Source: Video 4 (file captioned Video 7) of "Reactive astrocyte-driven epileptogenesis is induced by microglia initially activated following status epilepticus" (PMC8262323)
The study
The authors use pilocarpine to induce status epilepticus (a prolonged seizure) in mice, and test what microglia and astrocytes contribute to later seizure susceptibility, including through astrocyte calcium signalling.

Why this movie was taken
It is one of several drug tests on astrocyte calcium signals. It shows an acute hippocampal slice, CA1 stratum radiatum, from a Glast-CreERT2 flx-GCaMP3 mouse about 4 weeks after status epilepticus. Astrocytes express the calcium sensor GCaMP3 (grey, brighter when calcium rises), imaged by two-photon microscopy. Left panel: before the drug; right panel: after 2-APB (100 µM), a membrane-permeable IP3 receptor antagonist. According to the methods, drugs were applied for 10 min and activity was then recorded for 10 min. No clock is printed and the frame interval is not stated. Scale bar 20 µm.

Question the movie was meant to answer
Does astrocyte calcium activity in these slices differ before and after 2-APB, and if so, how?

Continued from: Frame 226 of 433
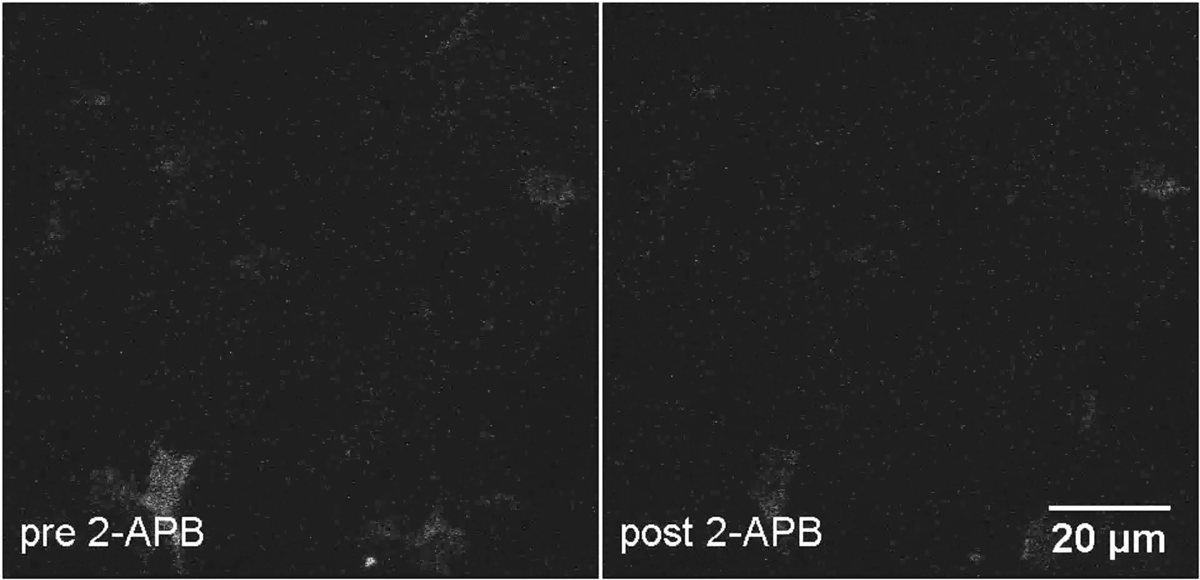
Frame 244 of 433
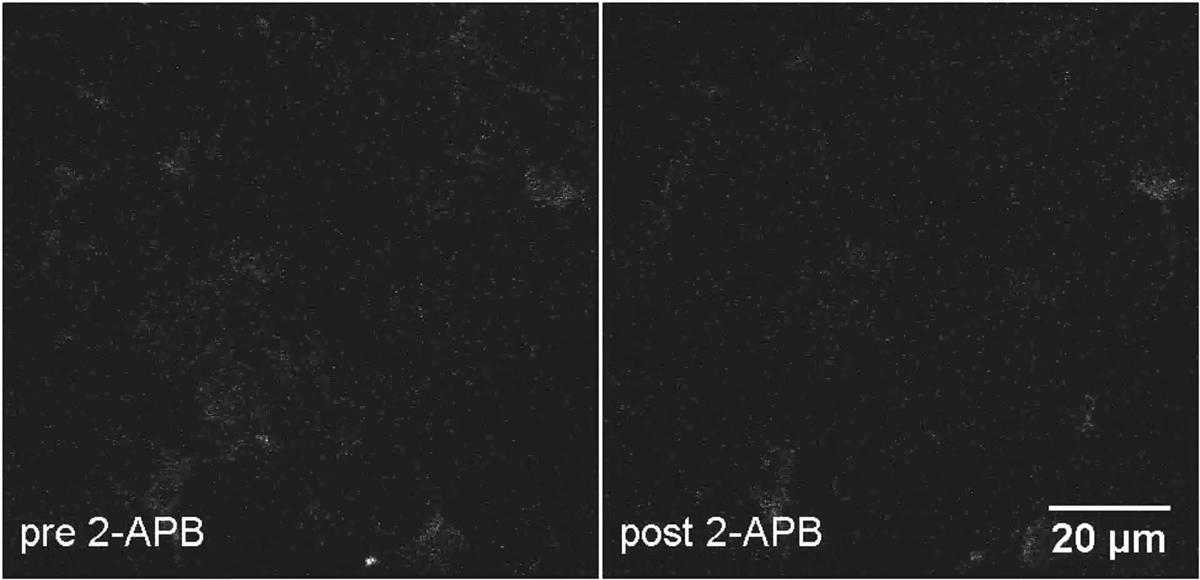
Before the drug, calcium activity moves from the elongated soma into branch territories. GCaMP3 in that soma drops steeply within a few frames, while side branches and a thin oblique process stay faintly lit. As it falls, the edge territory about 30 µm from the first astrocyte flares, spreads along radiating branches and fades within about ten frames. The first soma makes no matching upstroke, although a far stretch of its thin process lights briefly. This weakens the link suggested at frame 177: activity in that territory is not sufficient to trigger the soma, and it may belong to another astrocyte.

A patch roughly 30 µm from the first soma flares briefly. Later, a diffuse, mottled area emerges about 16 µm from the elongated soma, with a brighter spot at its margin. Its texture suggests a mesh of fine processes, where local release or calcium entry could act.

After 2-APB, the elongated soma's counterpart rises slightly and slowly for over ten frames and the first soma's holds weak signal, neither with an upstroke. A short branch stretch about 40 µm from the first soma's counterpart dims and partly relights, so residual signalling remains small and local.

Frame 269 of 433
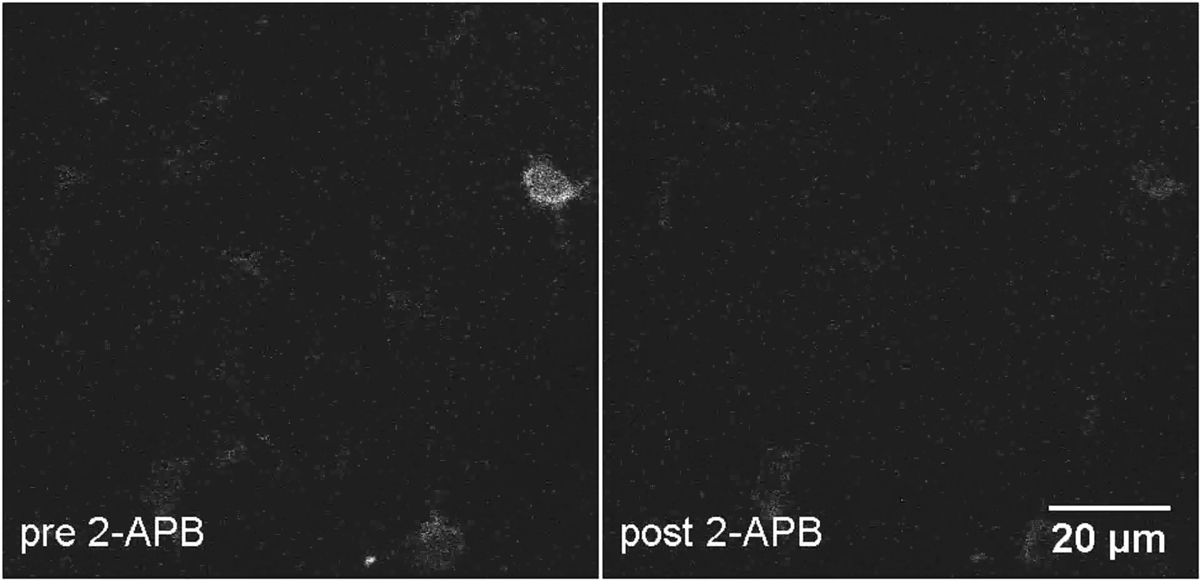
Before the drug, the first astrocyte begins another calcium transient after a long, low interval. Its soma holds a weak, roughly steady GCaMP3 signal for about 20 frames, with a dark centre, then jumps within two frames. Calcium fills the cell body, the process base is lit, and a thin process just begins to show. This fits store release crossing a regenerative threshold after refilling, with little visible priming foot.

The edge cell, about 60 µm away, starts to rise two or three frames earlier, so shared input could recruit both; no front joins them. The patch about 12 µm away shows no clear flare beforehand, so its earlier lead is not a consistent trigger. A branch patch about 35 µm away flares and fades some ten frames earlier, without a clear link to the soma. The mottled area near the elongated soma first spreads toward the ring-shaped cell, which brightens briefly, and is quiet by about frame 250.

After 2-APB, the matching soma rises slightly around frames 245 to 247, then dims, and a branch patch about 18 µm from it lights for about five frames. These remain small, local signals without a full somatic transient.

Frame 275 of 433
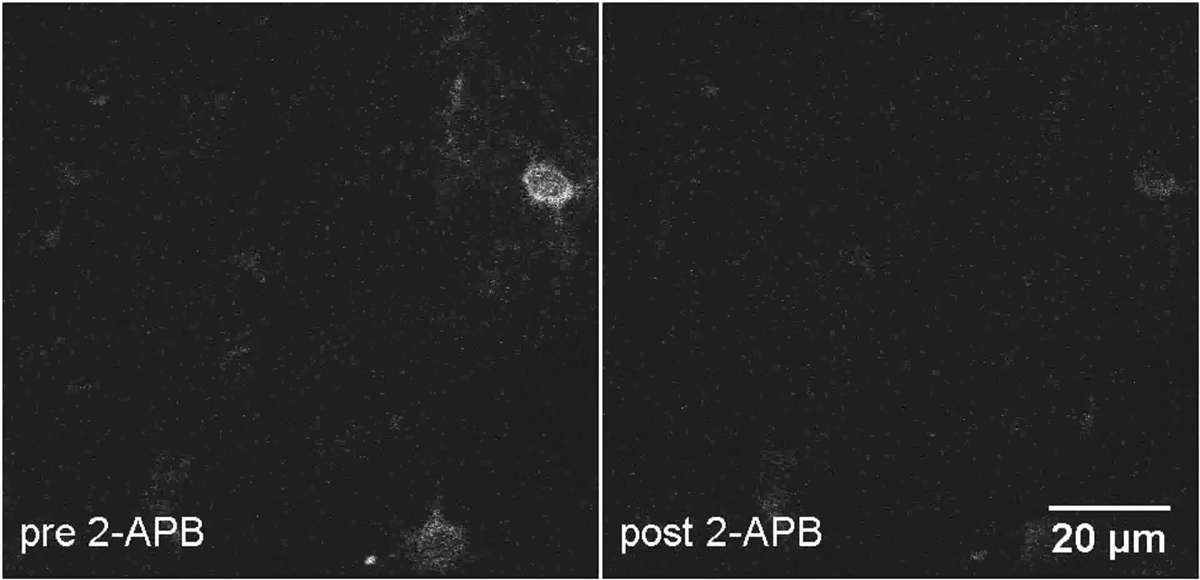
Before the drug, calcium activity moves outward from the first astrocyte's soma into fine branches while the soma starts to recover. GCaMP3 peaks in the soma around frame 273 and lights the thin process for about 10 µm, with a short branch on the opposite side. Within about three frames a branch stretch some 15 µm long brightens about 20 µm away, continuing from the edge territory, and a faint haze then fills part of the gap and the tissue on the other side of the soma. By the end the process base has dimmed and the soma shows a brighter rim around a darker centre.

The edge cell about 60 µm away peaks twice in these six frames, at 271 and 275, bracketing the first soma's peak. Two cells are therefore active together, though nothing is seen passing between them.

This soma-first order reverses the one at frame 177, so neither compartment consistently leads. IP3 or calcium spreading through one cell's branches would fit, as would coupling to a neighbour or shared input; the haze is too patchy to show a front.

After 2-APB, the matching soma and its thin process stay faint, with no upstroke or comparable branch recruitment.

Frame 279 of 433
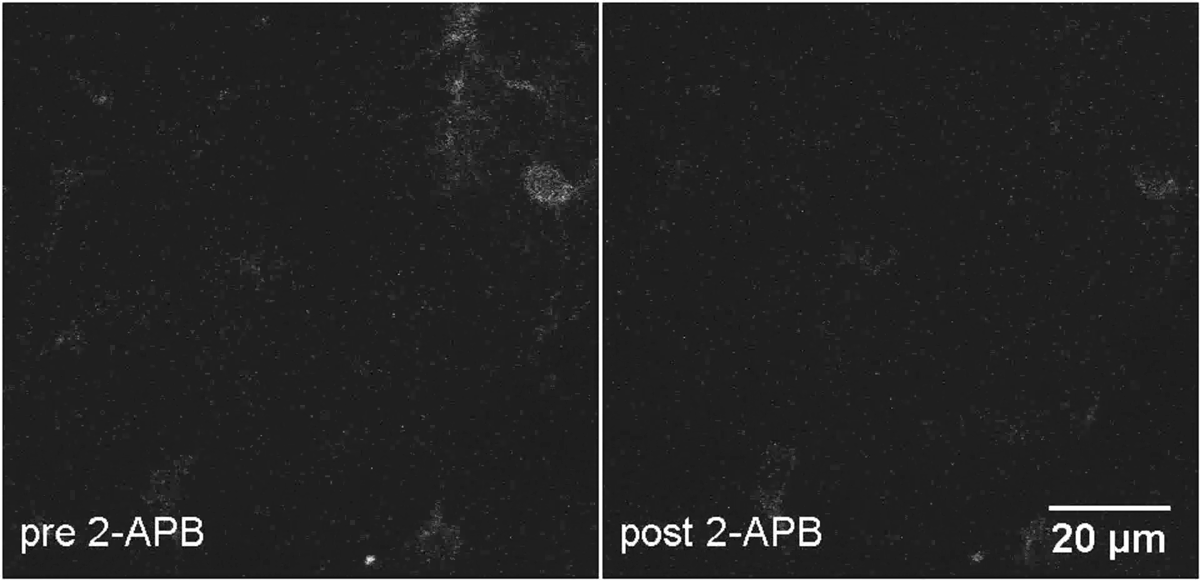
Before the drug, the first astrocyte's calcium drains from its soma while activity persists and spreads in the surrounding branches. Somatic GCaMP3 loses its bright rim and falls over four frames to an even, moderate level, still highest beside the process base. Meanwhile the thin process lights in broken stretches to roughly 30 µm, and its near part then dims while a faint distal piece remains. This outward sequence supports spread by diffusing IP3 or renewed local release, although the signal is weak.

An arched branch about 17 µm away appears and stays lit, and the edge territory brightens and widens as the soma falls. Its longer time course suggests local release or entry of its own, perhaps in a coupled neighbour. The edge cell about 60 µm away recovers over the same frames.

After 2-APB, matching somata remain faint, with only small branch flicker and no comparable branch recruitment.

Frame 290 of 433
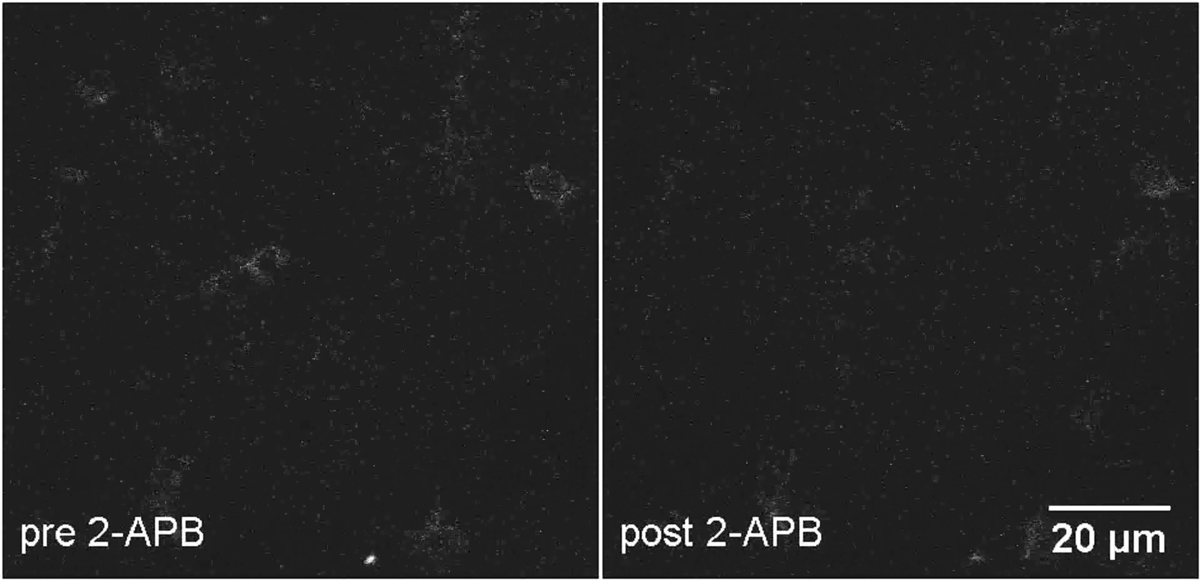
Before the drug, the first astrocyte finishes clearing calcium as activity moves to the ring-shaped cell about 50 µm away. GCaMP3 in the first soma falls mainly within the first few frames, then holds a weak rim around its dark centre. The edge territory briefly strengthens before fading, and the arched branch is nearly gone after about six frames, so those longer-lived branch signals also end.

A small patch about 14 µm from the ring-shaped soma flares, opens into a faint ring with short branches and fades within roughly seven frames. Over the last two frames the ring-shaped cell brightens abruptly along about 15 µm of soma and branches. The patch may have primed it through shared processes or coupling, but the gap between them fits independent firing equally well. The abrupt onset suggests regenerative store release.

After 2-APB, the matching first soma stays within its flicker, but an oblique branch about 10 µm from it lights from frame 284 and is still visible at the end. Local process signalling therefore continues without recruiting the soma.

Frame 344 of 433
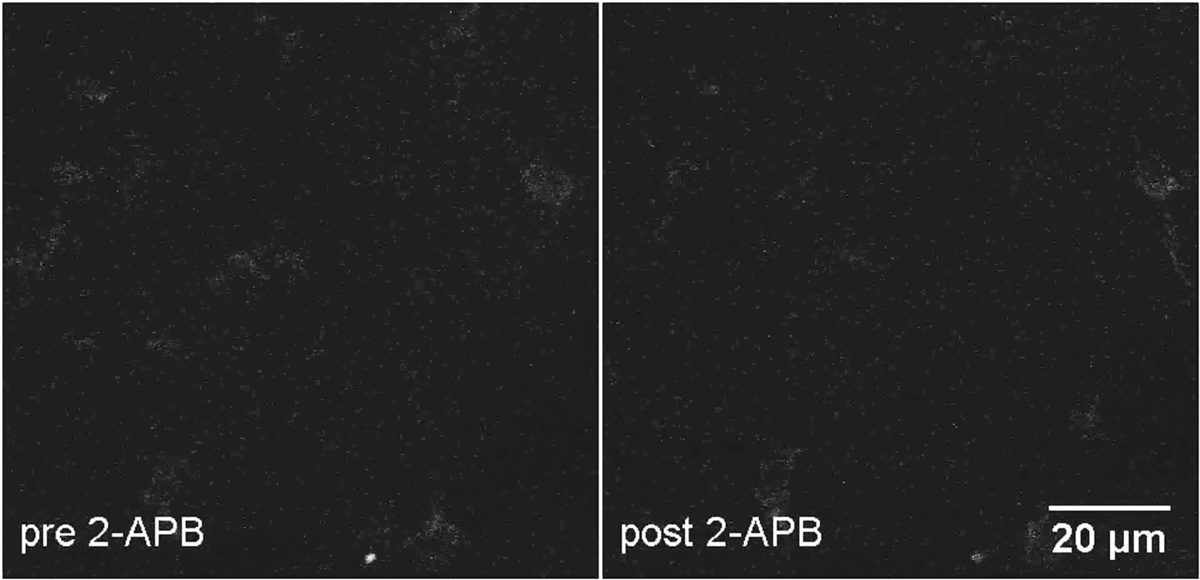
Before the drug, the ring-shaped astrocyte, the edge cell and the small distant soma all fire, several of them repeatedly. The ring-shaped cell's frame 290 signal fades within about nine frames; GCaMP3 then rises strongly beside its dark centre around frame 308 and fills a curved, grainy territory over 20 µm long, which fits store release recruiting a mesh of processes. Most is gone within about nine frames, but a branch patch near the far end remains, probably through local release or entry.

The edge cell, over 50 µm away, jumps within one frame and peaks two frames before the ring-shaped cell. The small soma, about 40 µm from the ring-shaped cell, fires three times, around frames 292, 303 and 314, the last strongest, and the edge territory flares just after. No front joins these cells, so shared input or separate oscillations are likelier than a wave. The edge cell later relights with an oblique process, while the first astrocyte only fluctuates.

After 2-APB, none of the matching cells makes such a transient. A branch nearly 20 µm from the first soma's counterpart lights around frames 298 to 311, and a thin process at least 10 µm long lights from that soma at the end, so residual signals stay in processes.

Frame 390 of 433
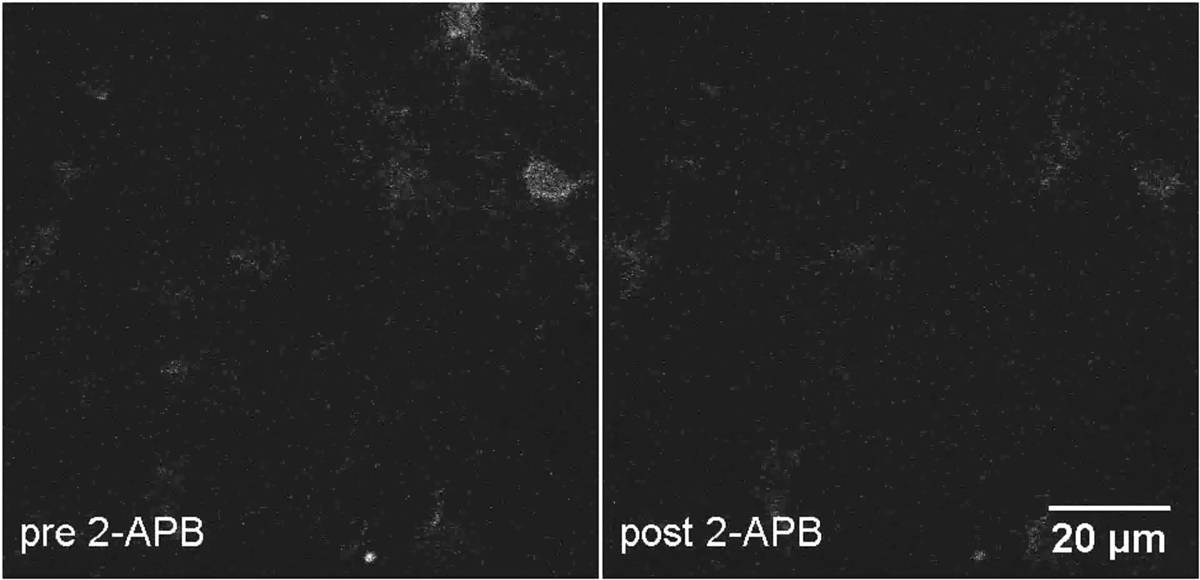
Before the drug, the first astrocyte fires briefly after activity in the elongated cell and nearby branch territories. The elongated soma fires twice, around frames 347 and 360. Next, a grainy territory roughly 14 µm wide, about 25 µm from the first soma, flares twice, around 365 and 377, probably a mesh of fine processes with its own release or entry. As its second flare fades, a branched patch lights about 10 µm from the first soma and the edge territory begins to build. The patch has largely gone when the soma jumps in the last frame, to well under half the height of its largest rises. This is another case of branches leading, although no consistent trigger has emerged. The edge territory's oblique process was brightest three frames before that jump, so coupling or shared input could recruit both.

After 2-APB, the thin process lit at frame 344 disappears and the matching soma stays faint. A side-edge patch persists, the ring cell's counterpart brightens briefly around frame 384, and a branch patch appears late. Residual local signals are therefore fairly frequent, but none becomes a strong somatic transient.

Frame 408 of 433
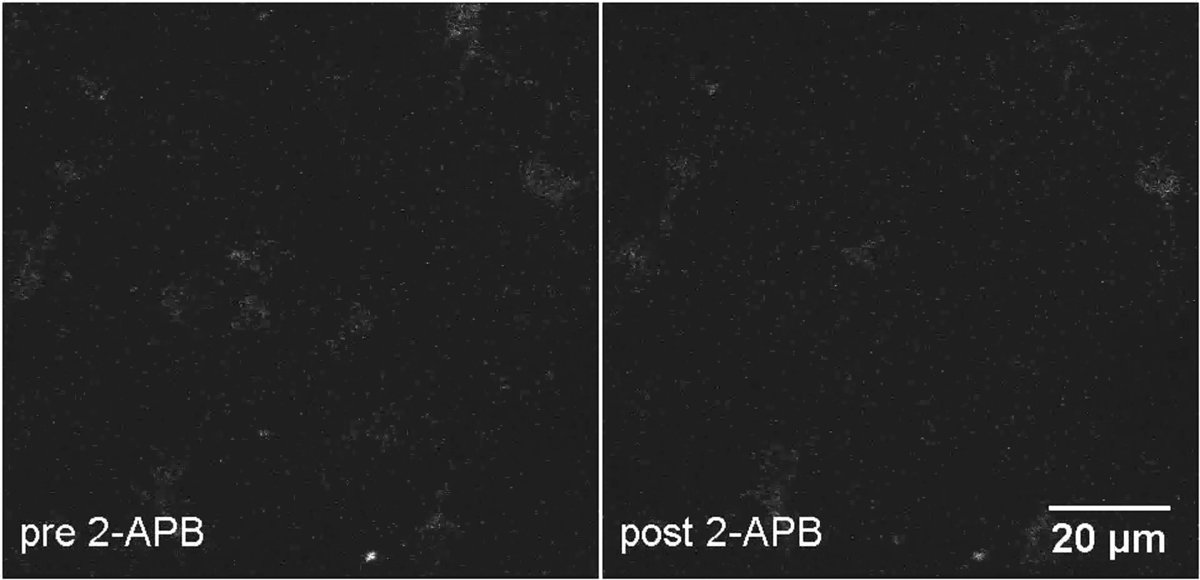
Before the drug, the first astrocyte clears most of its calcium while nearby branch territories stay active longer. Its soma holds its high level for just one more frame, drops steeply within two, then keeps a modest GCaMP3 signal, with a rim around a darker centre in some frames. Release has probably ended, leaving slower clearance or a weak leak. The edge territory instead peaks three frames after the soma's high point, lighting two diverging branches, then mostly fades within about nine frames. The grainy territory spreads again around frame 392 before going dark by about 402. Unequal durations suggest separate release and clearance, even if a shared input or coupling recruited them together. Small patches then light near the ring-shaped cell, probably local process signals.

After 2-APB, the matching soma shows only flicker around a steady level, similar to that of its pre-drug counterpart between transients, while a branch patch relights around frame 403 and fades. Comparable resting signal makes sensor loss or focus drift a less likely explanation for the missing upstrokes.

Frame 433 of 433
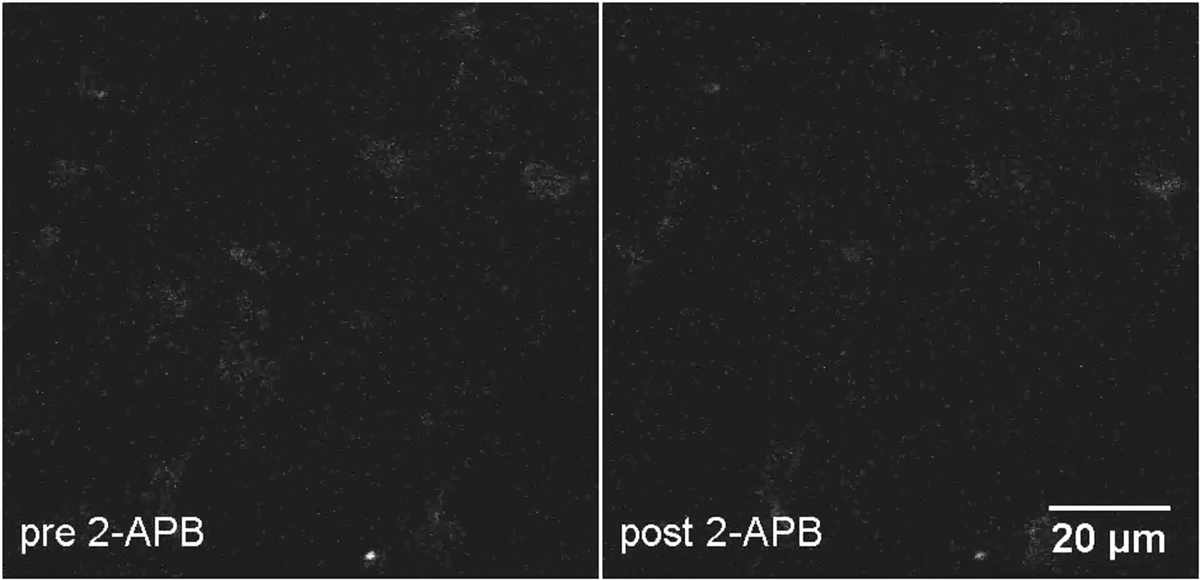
Before the drug, the closing calcium activity is mostly in fine branches, and no soma makes a strong upstroke. An oblique branch some 15 µm from the ring-shaped cell lengthens to about 13 µm by frame 416 and breaks up by 421; the ring-shaped soma's rim brightens briefly around 414, alongside this and a closer patch. The grainy territory relights at 421, spreads to roughly 13 µm by 429, then shrinks. The first soma keeps only modest GCaMP3 around its darker centre, so this territory's activity is not sufficient to make it fire. A diffuse patch about 18 µm from the ring-shaped cell appears in the last frames, probably local release or entry.

After 2-APB, the elongated soma's counterpart brightens slowly and evenly around frames 412 to 416, then fades without recruiting branches.

Across the movie, 2-APB is followed by loss of steep, repeated somatic transients. Weak local signals persist, and somatic rises become slow and smooth; the largest, in the edge cell at frames 53 to 78, reached less than half its pre-drug peak. This fits dependence on IP3 receptor release with incomplete block, but 2-APB's other targets, rundown, and a single before-and-after pair with no vehicle control limit that conclusion.

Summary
Astrocytes in this slice fire spontaneous calcium transients, mostly cell by cell, before 2-APB. The likely engine is IP3 receptor release from the endoplasmic reticulum, amplified by calcium itself and ended by pumping, although the movie shows only GCaMP3. The first astrocyte rises steeply near frame 8, recovers by 18, fires twice more by 30, then falls in steps with small rebounds near 49 and 65. It fires again from 96 to 120 and near 269, and more weakly near 160 and 390. Its signal often reaches branches, which usually dim before the soma, though nearby branch territories can outlast it (279, 408). Other cells fire too: the elongated soma at 88, 226, 347 and 360; the ring-shaped cell at 25, 88, 290 and 308; an edge cell at 207, 219, 271 and 306; and a small soma at 206, 292, 303 and 314. Some coincide (206–207, 271), but no front crosses the field. After 2-APB, matching somata stay weakly lit, with slow rises (edge cell 53–78, first cell 138–158, elongated cell 229–242 and 412–416) and local branch signals, but no steep somatic upstroke.

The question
Yes, activity differs: after 2-APB, steep, repeated somatic transients with wide branch recruitment are missing, while weak, slow or local signals persist. Raised signal fills roughly one ninth as much area and time as before. The exception is the edge cell, which rises once for about 25 frames, to less than half its pre-drug peak and without an abrupt step. The movie answers clearly for this field, but only partly for the mechanism. Loss of IP3-driven release fits, but 2-APB also blocks several connexin channels (PMC11687724) and affects other targets, and there is no vehicle control or washout. Resting signal in the first soma is similar before and after, so bleaching is an unlikely cause. In the paper's companion recordings, strong somatic transients survive tetrodotoxin but not CPA, which empties stores; repeat recording alone therefore need not silence astrocytes. Focus drifts slowly: a constant bright spot before the drug only gradually appears after it, yet strong transients stay absent even then. No non-seizure tissue is shown here, so nothing links the activity to status epilepticus.

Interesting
1. 2-APB seems to change the kind of signal as well as its frequency. The edge cell's one long rise after the drug climbs over about eight frames, where before it jumped within one to four. Branch signals also survive (49, 112, 308, 344). Partial IP3 receptor block would remove the regenerative step and leave slow release; calcium entry could do the same. I am confident of the slow rise, which the scale label partly hides, but unsure of its source. Dose series, low external calcium and IP3R2-knockout slices would separate these.

2. Branches sometimes lead the first soma (89–96, 148–160, 380–390) and sometimes follow it (269–275), while territory activity can occur without it firing (229–236, 421–429). Branches may prime the soma without being sufficient. Confidence is low, because cell boundaries are unknown. Sparse labelling, faster volumetric imaging and local IP3 uncaging would test this.

3. The first astrocyte, edge cell and small soma each fire repeatedly at irregular intervals, mostly out of step. This could reflect store refilling within each cell, or separate local inputs. I am confident of the repetition, but not its cause. Event timing across many cells, with purinergic or glutamate receptor blockers and a store-calcium sensor, would help.

